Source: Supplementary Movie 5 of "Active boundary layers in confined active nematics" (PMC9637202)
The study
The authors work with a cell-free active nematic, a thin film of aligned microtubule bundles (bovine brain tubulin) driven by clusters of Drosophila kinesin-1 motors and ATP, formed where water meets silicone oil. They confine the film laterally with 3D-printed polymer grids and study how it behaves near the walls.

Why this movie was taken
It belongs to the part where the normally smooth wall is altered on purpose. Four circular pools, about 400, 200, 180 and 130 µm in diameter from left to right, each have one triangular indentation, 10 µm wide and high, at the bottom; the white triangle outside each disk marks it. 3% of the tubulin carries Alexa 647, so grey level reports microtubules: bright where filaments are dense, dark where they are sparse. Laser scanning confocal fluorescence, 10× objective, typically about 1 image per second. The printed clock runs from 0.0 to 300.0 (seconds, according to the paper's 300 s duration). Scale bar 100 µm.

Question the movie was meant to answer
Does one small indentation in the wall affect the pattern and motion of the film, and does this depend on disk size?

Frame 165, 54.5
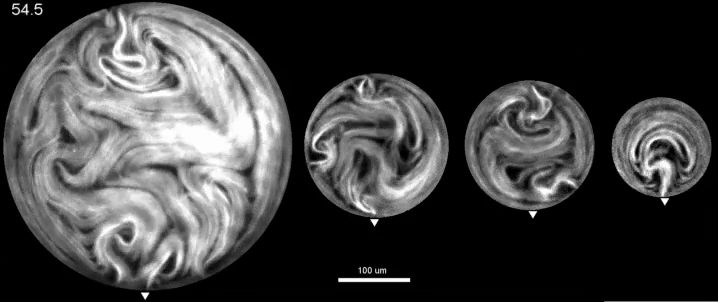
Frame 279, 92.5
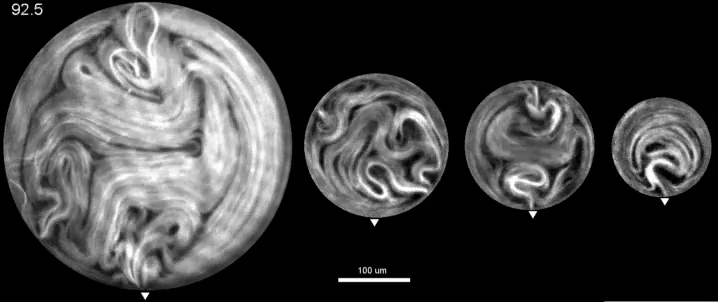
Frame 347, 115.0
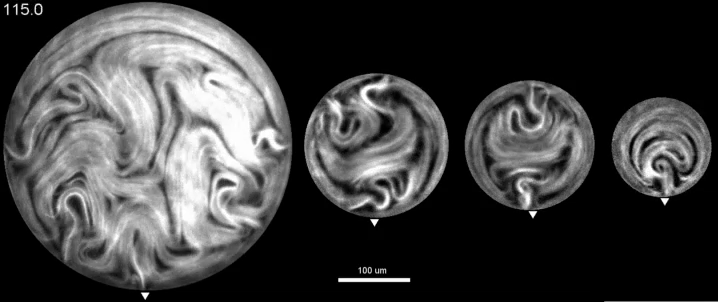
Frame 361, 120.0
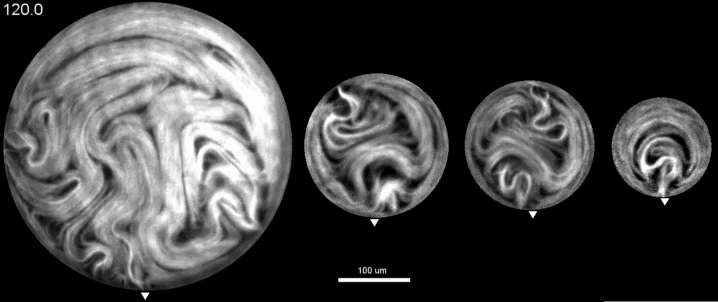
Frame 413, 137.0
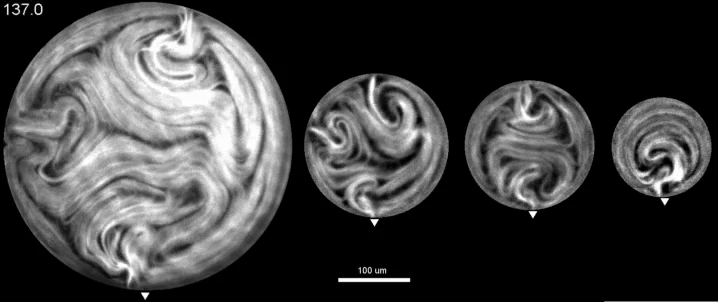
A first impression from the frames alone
An unmarked wall site buckles at nearly regular intervals. The notes record wall buckles within about 10° of one spot near 38, 66, 94, 130, 155 and 263 s. The first four gaps are 28, 28, 36 and 25 s, and the last, 108 s, is about four times the typical gap. This suggests a relaxation rhythm in which the wall layer refills, reaches a buckling threshold and releases, at a site with spatial memory. It rests on six events picked by eye, so the regularity may be chance. A small wall flaw or the distance from the notch fold could fix the place.

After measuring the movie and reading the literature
Unmarked wall spot repeatedly starts folds, without rhythm
In one 200 µm pool, 7 of the 11 folds that an automatic detector saw start on quiet wall away from the notch began at the same unmarked spot, at times that follow no demonstrable clock; why that spot is favoured was not tested.

The film lies along the wall until it buckles, leaving a fold (a -1/2 wall defect with a bright plume). The first reader saw folds recur near one upper-right spot of the 200 µm disk and proposed a rhythm with spatial memory. The place is real; the rhythm is not demonstrated; the cause is untested.

I mapped bundle order near the wall against time and traced each fold back to its start. Of 11 starts on quiet wall away from the notch, 7 lie at 56-62°, after dropping one re-detection. An eighth, at 142 s, was added from a looser detector and seen in the frames. My earlier free-arc test used only births chosen for being near 60° and was circular. Redone with every start, redrawn within its own fold-free arc, it gives p=0.0001 to 0.009. Eight other detector settings agree, and the detector finds starts at the etched notch. Folds occupy 60° about as often as the notch, 0.47 against 0.41.

The timing claim fails. Births at 142 and 248 s were missed. Intervals of 29, 29, 34, 12, 14, 92 and 16 s are no more regular than chance (P=0.47). The long gap is a fold staying in the zone from 156 to about 237 s, not missed cycles. New folds appear a variable 8-27 s after the last departs, which suggests clearance rather than a clock (inference).

Why 60°? A fixed feature of wall or contact line is my best guess (60%). Births did not follow the middle of the free arc, and the mirror position was free more often (57% against 37% of the time) but gave at most one start. Against it, the rim shows the notch but nothing at 60°, two quiet starts also coincide near 150°, and the right wall, nearly always free, never gave one, so flow may shape where buckling is possible. Flow was not measured.

It did not repeat: Movie 1's walls and the 400 µm disk show no significant site. The finding belongs to one disk.

The paper plots these births: in Fig. 3g the starts line up in a column away from the notch, without comment. Its 'random positions' statement concerns another disk. In peer review the authors expected micro-roughness and manufacturing imperfections. Since the paper's message is that a tiny indentation anchors defects, an accidental site would be a new case of a known kind. It cautions that in this disk the notch may have had a competitor. Rotating the grid, a second grid, or electron microscopy of that wall would decide.

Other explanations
(1) Self-organised geometry: spacing from the notch plus a persistent chiral flow fixes 60°. About 25%. For: births follow clearance; the right wall (330-0°) was almost always free and never gave a start, so the wall is not uniformly receptive and flow may suppress buckling there; 148-150° also repeats. Against: independence from the free-arc midpoint and the little-used mirror position. Flow direction was not measured.

(2) Another fixed outside cue (meniscus tilt, illumination). About 10%. Not tested.

(3) True relaxation oscillator. About 5%. For: gaps of 29, 29, 34 s; first six births CV 0.42, P=0.04, window chosen afterwards. Against: whole record no more regular than chance.

(4) Chance or picking artefact in the position: under 1-2%; worst p in the fair test 0.009.

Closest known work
Nearest: PMC9637202 (source, opened). Same: a fixed wall site, the etched 10 µm notch, makes and holds folds; its Fig. 3g plots these births. New here: counting that an unmarked site in the 200 µm disk does likewise, and that its timing is not periodic. PMC5601458 (opened by keyword): active nematic swirls on smectic domains release stress in periodic bursts, T about 25 s. Same: build-up and buckling, similar time. Differs: whole-swirl rhythm, no wall site. Opathalage et al. known only through the source: periodic nucleation in circular cavities. Searches, limited to open titles and abstracts, gave nothing on unintended wall nucleation sites.

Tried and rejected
Period fit, autocorrelation and CV: no rhythm. First six births regular (P=0.04): window chosen afterwards, rejected. My first free-arc test (none of 50,000 draws) used only births already selected near 60°, so it was circular; withdrawn and replaced by a check, which uses every detected start. Looser onset detector also fired along moving folds; used only to add 142 s. Several of the 17 starts (118, 220, 228, 244.7 s) had earlier fold signal nearby and are likely re-detections, hence the 12-start subset. Visible flaw at 60°: not found. Sites in the 400 µm disk (about 200°; about 345° by eye): not significant. A script failed and was redone. No identical frames.

